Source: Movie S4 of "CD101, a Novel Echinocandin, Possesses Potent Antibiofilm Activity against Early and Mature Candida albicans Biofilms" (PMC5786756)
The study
The authors grow biofilms of C. albicans SC5314 on silicone elastomer catheter discs, expose them to CD101 or fluconazole at different stages, and measure metabolic activity, thickness and appearance. CD101 belongs to a drug class that blocks synthesis of β-1,3 glucan, a fungal cell wall component.

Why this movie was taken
It belongs to the time-lapse part of the study. Blastospores (yeast forms) were adhered to a disc for 90 min, then allowed to germinate and form biofilm for 3 h before CD101 (0.25 µg/ml) was added. Imaging began immediately after drug addition and continued to 16 h, at 37°C. Single panel, phase contrast, greyscale, no fluorescent marker; the matching figure gives ×63. No clock or scale bar is visible in the frames shown. The yellow-headed arrow was added by the authors. File numbering leaves some doubt: it could be Movie S3 (same dose and magnification, drug added straight after adhesion), but the hyphae present at the start fit Movie S4.

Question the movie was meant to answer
How do the growth and shape of already germinated C. albicans cells and hyphae behave over time in the presence of CD101?

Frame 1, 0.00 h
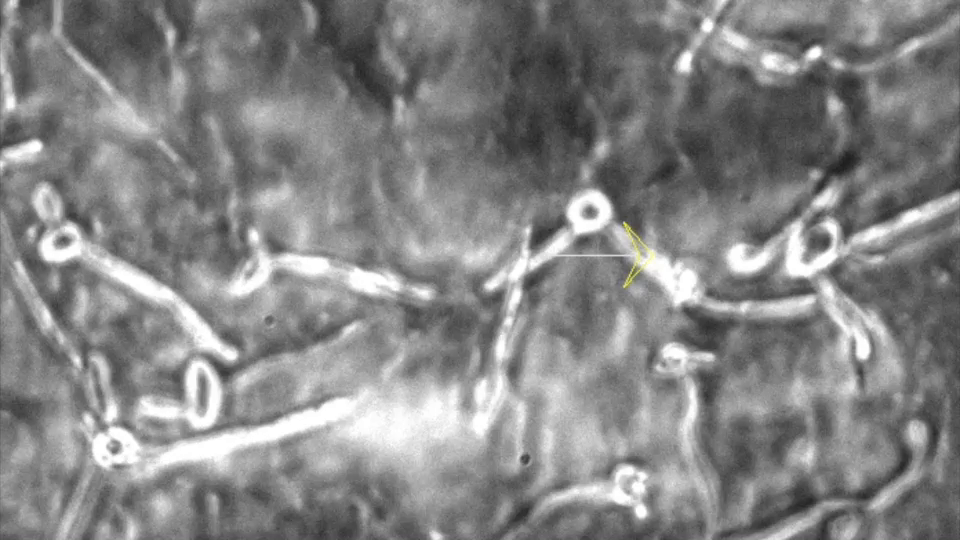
Candida albicans is at the start of biofilm formation here: adhered yeast cells have germinated and sent out hyphae, which in an untreated biofilm would lengthen, branch and interweave into a mat. Rounded mother cells still sit at the base of straight tubes, some bearing more than one filament. Small oval cells beside them are probably buds or ungerminated yeast, and blurred filaments suggest that hyphae already lie at several depths.

A hypha grows at its tip, where vesicles deliver membrane and wall enzymes while turgor pushes the soft new wall outward. Fks glucan synthase in the plasma membrane spins out β-1,3 glucan, the load-bearing scaffold that is cross-linked with chitin behind the tip. CD101 blocks that synthase but does not dissolve existing glucan, so tips, emerging buds and new septa should be most vulnerable. The movie tests whether germinated cells can keep extending, or whether they stall, swell or burst.

Drug has only just been added, so the present shapes mostly record the preceding 3 h of growth. Most tubes are slender and continuous, without obvious swelling at their tips. The lumpy cluster beside the arrow, and similar knobbly mother cells below it, could be crowded buds or already damaged cells; one frame cannot separate these, nor show which hyphae are still growing.

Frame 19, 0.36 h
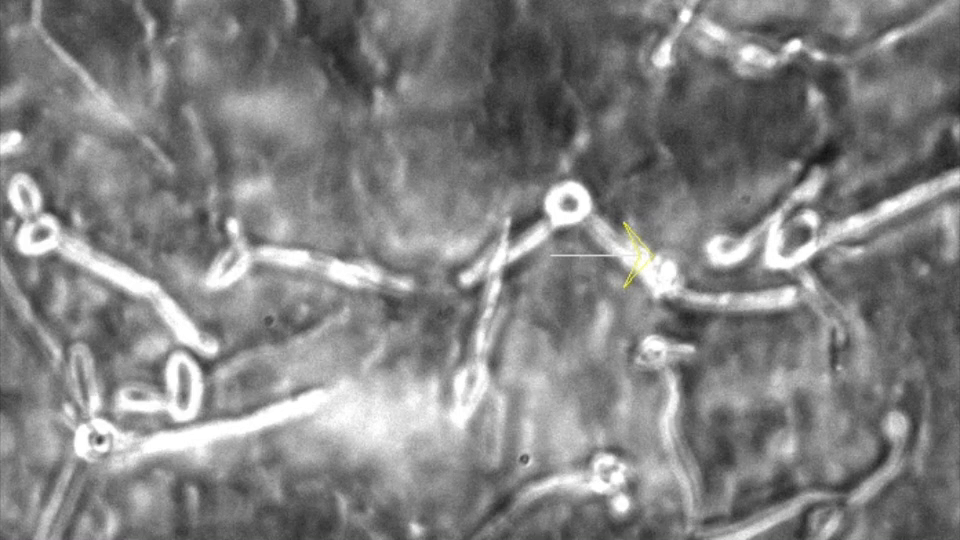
*Candida albicans* buds and rounded ends enlarge slightly over these 20 minutes, while no traceable hypha clearly lengthens. The small bud on the elongated mother cell left of centre becomes about a fifth wider, and the already rounded end of the curved lower hypha about a tenth wider. Growth may therefore be turning from elongation toward swelling in all directions, as expected if CD101 starves new wall of β-1,3 glucan while turgor still pushes on it. Two small increases could also be ordinary bud growth.

The filament below the large rounded cell, to the right of the arrow, loses its bright tip by 0.36 h. At 0.20 h, seen in another focal plane with reversed contrast, it is a continuous tube. Tilting out of the plane therefore explains its fading at least as well as lysis, and no breach is resolved.

Other tips stay at the same distance from their mother cells. Untreated hyphae on silicone at 37.5°C advance about 0.4 µm per minute (PMC7643834), which would be roughly 9 µm here. Extension may already be stalling, although only three views, two of them in the same plane, cover the interval. The lumpy cluster by the arrow is largely unchanged.

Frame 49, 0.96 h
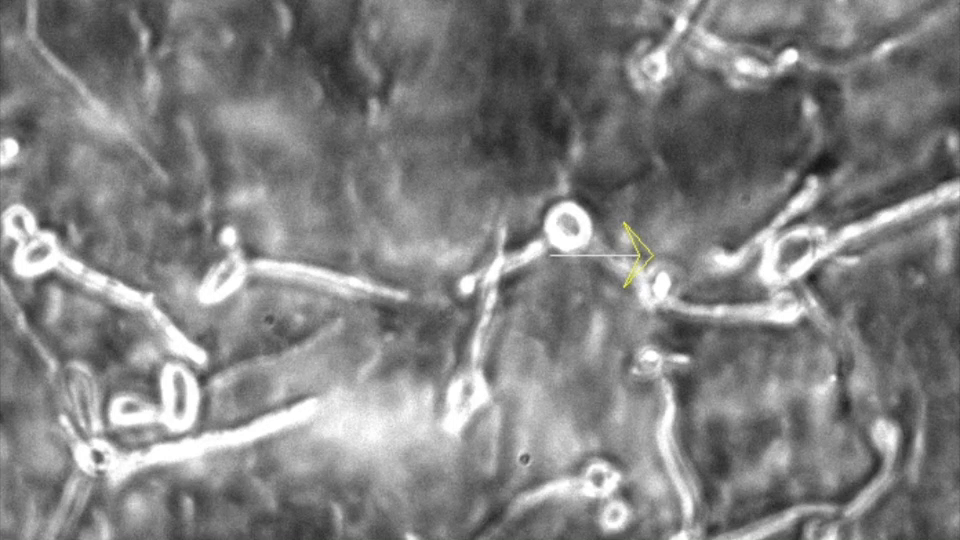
Growing points across the network round up instead of lengthening. Over this half hour the small bud on the elongated mother cell left of centre becomes a bead about a quarter wider, the one below the lower cluster swells from a bright dot into a distinct ring, and the free end of the tube near the round mother cell thickens into a bead. The horizontal tube in the pair of cells at the left also grows fat and round-ended, and the round mother cell itself looks larger. Turgor is probably inflating the newest wall, which cannot be braced with fresh β-1,3 glucan once CD101 blocks Fks. Seeing the same change at several tips and buds in one focal plane makes defocus an unlikely cause.

Hyphae still do not extend measurably from their mother cells, so material that would have built a longer tube may be going into wider ends.

The tube joining the round mother cell to the cluster at the arrow loses contrast between about 0.5 and 0.7 h and stays faint. The mother cell shifts position in the same step, so tilting of the tube out of focus is likelier than lysis, though a leaking compartment is not excluded.

The long hypha at left changes from evenly bright to banded, possibly through vacuole or cytoplasm rearrangement.

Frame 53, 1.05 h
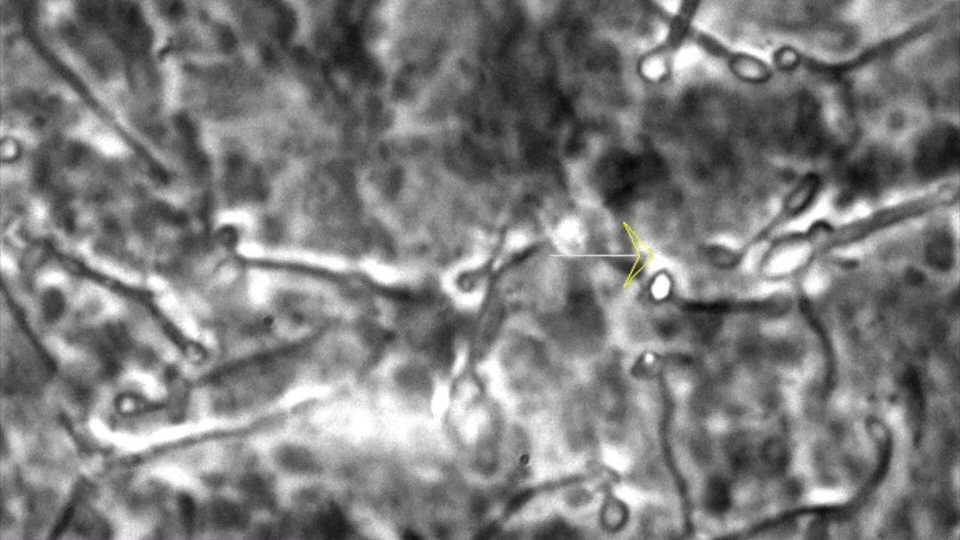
The hyphal network probably did not change suddenly here: nearly every cell and tube reverses contrast together, within one ten-minute step, while keeping its position and course. A focal shift explains this far better than simultaneous lysis, and the same reversed view appeared once before, at 0.20 h. The dark tubes and faded mother cells therefore cannot be read as death.

Comparing these two matching views shows what CD101-exposed cells have done over about 50 minutes. The left hypha's tip was blunt and is now a small ring, the horizontal tube of the left pair has gained a beaded end, and the bud on the elongated mother cell has become a broad dome. The round cell of the pair at the top has grown about two thirds wider, and the short spur beside it has filled out into a bright round cell. New wall lacking β-1,3 glucan is probably yielding to turgor at tips and buds. Small differences between the two planes could contribute, but the same rounding was visible before the reversal.

The hypha below the large cell right of the arrow is a continuous tube, as it was at 0.20 h, so it had not lysed. The left hypha ends about where it did, so swelling has accompanied little or no elongation.

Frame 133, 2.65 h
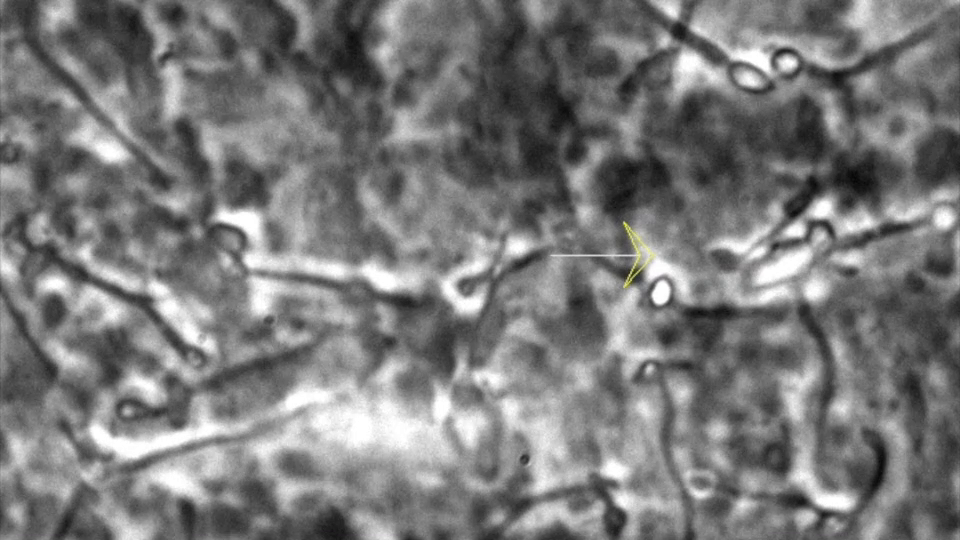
Swollen cells now fail one after another while the hyphae stay arrested. The round mother cell left of the arrow and the bud at the bottom lose their bright bodies by 1.21 h. The cell above that bud and the mother cell of the crossing hypha follow by 1.37 h, then the elongated mother cell left of centre by 1.85 h and the pair at the base of the left hypha by about 2.05 h. At the top, the swollen end of the short spur widens until 2.05 h, then by 2.21 h is only a grey outline beside a still-bright neighbour. Each change fills one ten-minute step and stays local and permanent, so rupture of glucan-poor wall under turgor is probable. Several of these cells lay above the focal plane, where detachment could look similar.

Other cells still inflate: the bud on the elongated mother cell, the round cell of the top pair, and the elongated cell right of the arrow, which lengthens toward the arrow.

The curved lower hypha swings between 1.37 and 2.05 h, probably through loosened attachment, and its rounded end becomes narrow and pointed, as a burst or emptied tip might. The left tips do not advance, although untreated hyphae could add about 40 µm at published rates (PMC7643834). The hypha descending from right of the arrow reaches farther until about 1.5 h, through residual growth or settling into focus.

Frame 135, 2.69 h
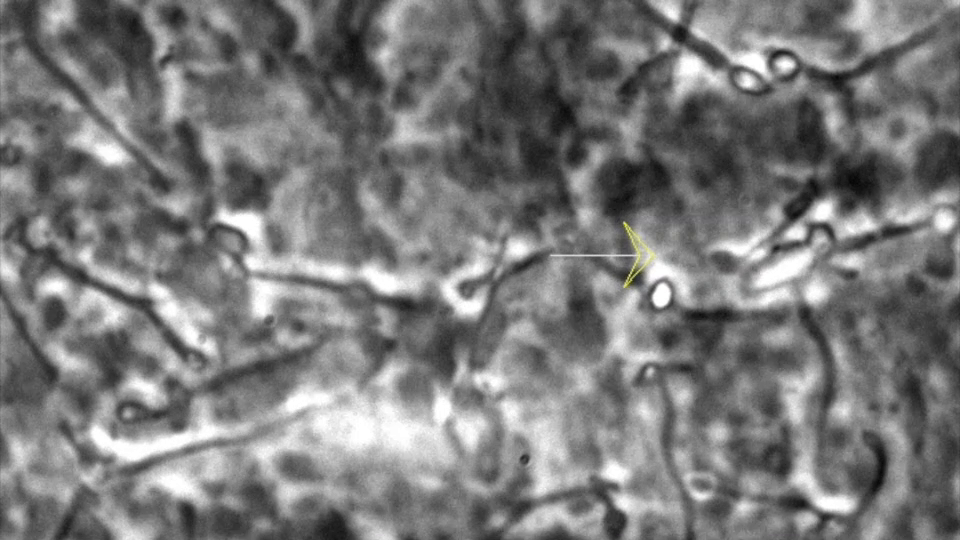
The oval cell of the top pair probably loses turgor here, in a single ten-minute step, while the hyphal network around it does not visibly change. It shrinks and most of its bright interior dims, while the round cell attached to it keeps its size and stays bright. A leak through CD101-weakened wall, perhaps near the neck between the two cells, would deflate one cell and spare a neighbour sealed off by a septum. The outline of the oval cell persists, so this is less complete than the earlier losses, and a small tilt of loosely attached cells remains possible.

The left hypha still ends in the same small round profile, neither larger nor burst. Untreated *C. albicans* hyphae on silicone could add about 4 µm in ten minutes (PMC7643834), about two hyphal widths, so the stillness modestly supports growth arrest. The bud on the elongated mother cell and the elongated cell right of the arrow keep their outlines and do not burst.

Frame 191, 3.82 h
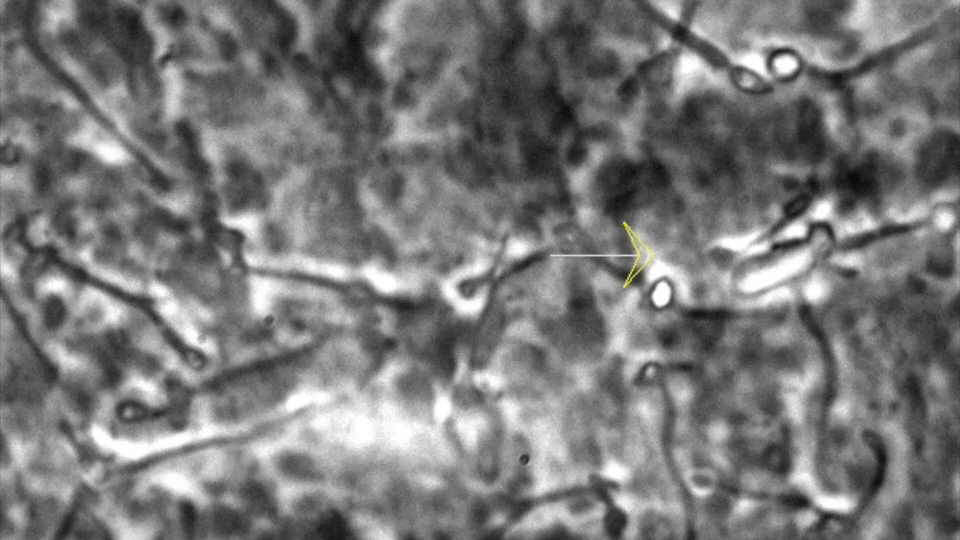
A swollen bud probably bursts in this interval, the most convincing case so far. The bud on the elongated mother cell, at the base of the long central-left hypha, has been inflating since drug was added, and up to 3.06 h it is a large, bright, thin-rimmed bag. By 3.22 h, one step later, it is a small, dark, irregular remnant that does not recover. Its hypha and neighbours keep their contrast, so neither focus nor general movement explains it. Steady swelling followed by abrupt collapse fits turgor rupturing wall made without enough β-1,3 glucan. A bud consists mostly of new wall, so it should be especially vulnerable. No breach or escaping cytoplasm is resolved.

The attached hypha stays intact, as it would if a septum sealed it off and if wall made before CD101 still carries the load.

Two other cells keep inflating. The round cell of the top pair grows about 15% wider beside its shrunken oval neighbour, and the elongated cell right of the arrow becomes longer and smoother. The left hypha's ringed tip neither advances nor enlarges, and the bead below it slowly loses brightness, possibly as its contents become diluted.

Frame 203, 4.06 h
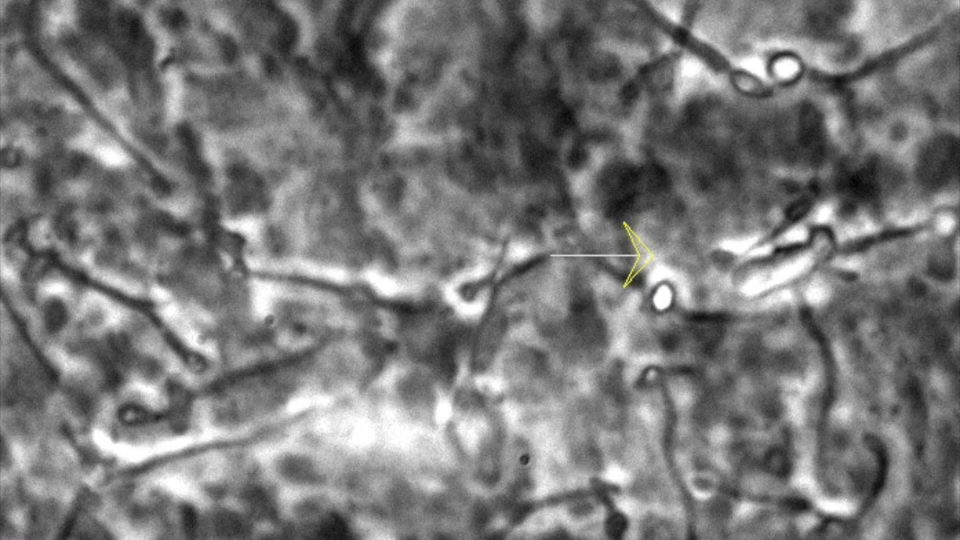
The hyphae remain arrested, and no cell visibly bursts, collapses or buds over this quarter of an hour. Untreated *C. albicans* hyphae in other work could advance about one cell diameter in this time, yet the left hypha still ends at the same small round profile, and the hypha descending from the large cell right of the arrow keeps its length and course. This supports CD101 having stopped apical extension, while wall laid down earlier continues to hold the tubes' shape.

The round cell of the top pair stays very bright and, if anything, is a few per cent wider, so it still appears turgid beside its deflated oval neighbour. The large elongated cell right of the arrow starts to change: its dark outline blurs at the arrow-facing end and the adjoining interior brightens, which may be wall beginning to yield there. No rupture is resolved, and halo from overlapping cells could blur the edge too. Damage has so far struck scattered cells at intervals rather than spread through the network, but phase contrast cannot tell whether the unchanged cells are alive.

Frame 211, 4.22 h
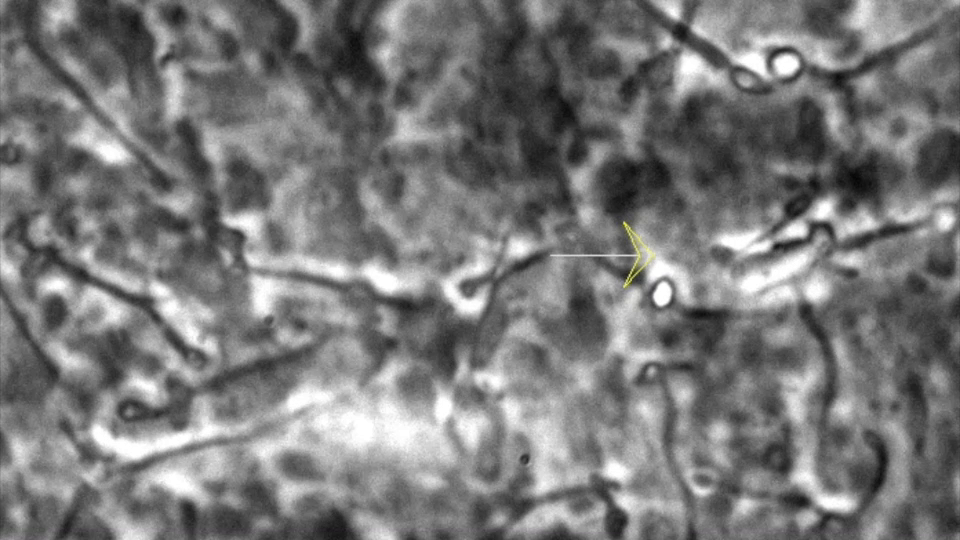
The hyphal network did not visibly change over these roughly ten minutes. The left hypha ends in the same small round profile, neither longer, wider nor burst, and the bead-ended tube below it keeps its shape. The whole field drifts together by a fraction of a hyphal width, so the small displacements are not growth or bending. In the top pair, both cells keep their outlines, and the bright cell just below the arrow neither buds nor collapses.

The continued stillness fits CD101-arrested tips on tubes held by older glucan and chitin, but ten minutes adds little on its own. In other work, *Candida* cells under echinocandin stress activate the cell wall integrity pathway and make extra chitin. Such reinforcement could help these survivors hold their turgor, though phase contrast shows neither wall composition nor viability.

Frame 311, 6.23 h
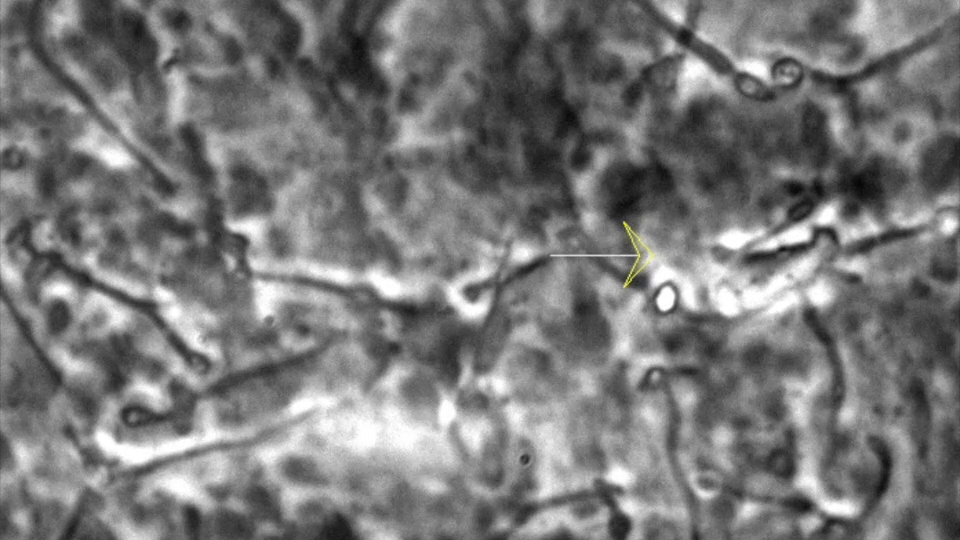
Another swollen cell probably fails here while the hyphae stay arrested. The round cell of the top pair had reached about 1.6 times its width at 1.05 h. Between about 4.4 and 4.7 h it contracts slightly and loses its even, bright interior, then remains a ring with dark granular contents. Its oval neighbour changes little, so a general focus change is unlikely. Inflation, then slight shrinkage and granular contents, fit a membrane that leaks inside a persisting wall; vacuole rearrangement could look similar.

The large elongated cell right of the arrow changes more slowly and keeps expanding. From about 4.9 h its bright region broadens toward the arrow, and by 6.23 h it has rounded lobes and dark specks, while the thin tube beneath it fades. Turgor is probably stretching glucan-poor wall, or contents may be leaking; no breach is resolved, and halo from shifting cells could contribute.

The left hypha and its neighbours still do not extend over two hours, strongly supporting growth arrest. The bright cell below the arrow remains intact without budding.

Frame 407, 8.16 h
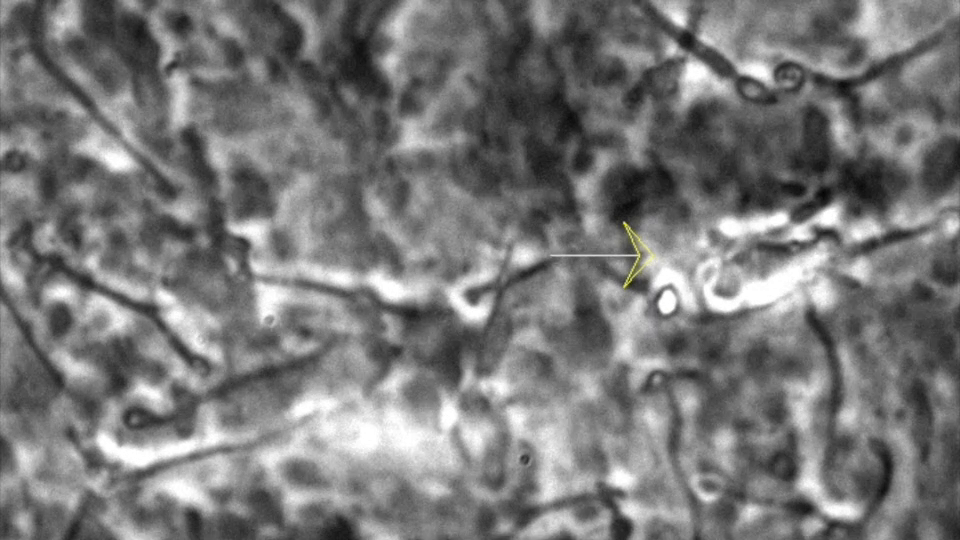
The cells right of the arrow change in two ways, first abruptly and then slowly, while the rest of the hyphal network stays arrested. Between 7.24 and 7.40 h, in one ten-minute step, the lobes of the large elongated cell become a curved bright rim around a grey, rounded interior. In the same step the thin stalk of the oval cell above disappears, leaving a small dark remnant, and the hypha descending from this site shifts. The rest of the field does not change, so focus is not the cause. A compartment of CD101-weakened wall may have given way and let its neighbours settle, although a sudden slip of overlapping cells under pressure from the swelling would look similar, and no escaping contents are resolved.

Afterwards the rim and the grey interior sharpen gradually to 8.16 h, and the dark tube above fades at its arrow-facing end. This slower phase fits continued stretching or leakage.

The round cell of the top pair never regains its bright interior, which favours lasting damage over transient vacuole rearrangement, though it is not proof of death. The left hypha neither extends nor swells, and the bright cell below the arrow still makes no bud.

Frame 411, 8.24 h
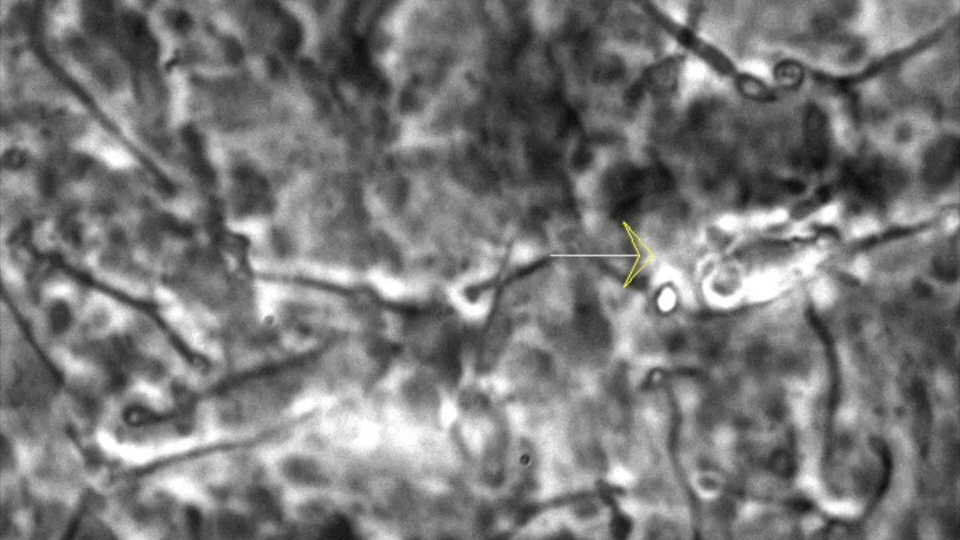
One small rearrangement continues at the site right of the arrow over this ten-minute step, while growth elsewhere remains arrested and no cell bursts. The grey rounded interior gains a nearly complete pale edge, so it looks like a separate round body inside the curved rim, and the dark tube above it looks thinner. The rest of the field keeps its contrast, so a general focus shift is unlikely. A rounding protoplast, a swelling vacuole or a small roll of overlapping cells could each produce such an edge. The change is slight and no contents escape, so it shows no rupture.

The left hypha ends where it did, and the hypha descending from right of the arrow keeps its length and course.

The round cell of the top pair keeps its outline and dark granular contents, as a persisting wall around a damaged cell probably would. The bright cell below the arrow keeps its shape and has not budded, though its brightness alone does not prove that it is alive.

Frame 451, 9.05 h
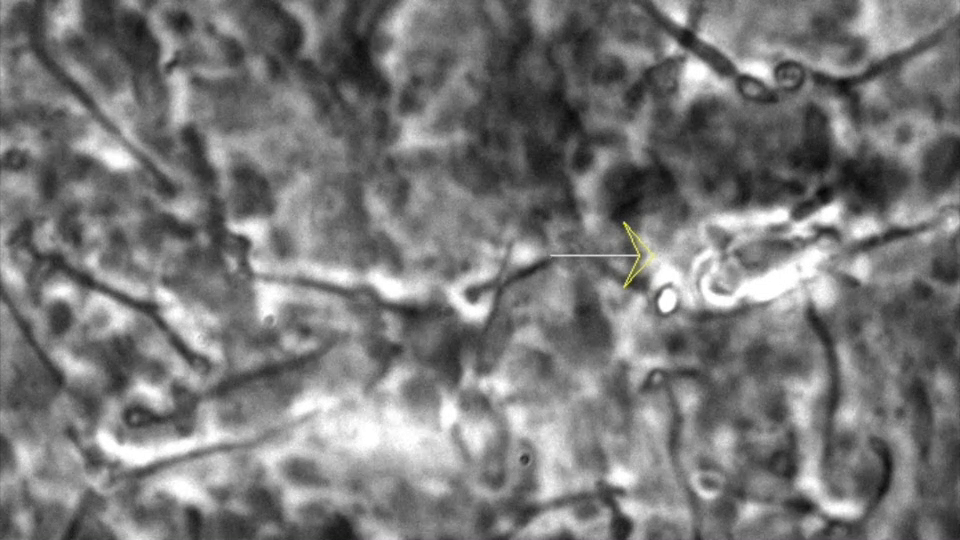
The cells at the remodelling site right of the arrow keep changing slowly, while the rest of the network stays arrested. The narrow dark compartment above the large elongated cell gradually becomes a broader, greyer lens, most clearly from about 8.64 h. Over the same period the grey rounded interior beside it loses its nearly complete pale edge and becomes an irregular wedge inside the persisting bright rim. Dark phase contrast partly reflects dense cytoplasm, so widening with paling would fit a compartment that is taking up water or leaking while its CD101-weakened wall yields. No breach is resolved, and slow rolling of overlapping cells could look the same.

The lost edge argues against the rounded interior being a stable, separate cell, and no new bud or hypha emerges from the site. Neighbours keep their contrast: the left hypha's tip, the granular round cell of the top pair and the bright cell below the arrow are all unchanged, so a general focus shift is unlikely and damage remains local.

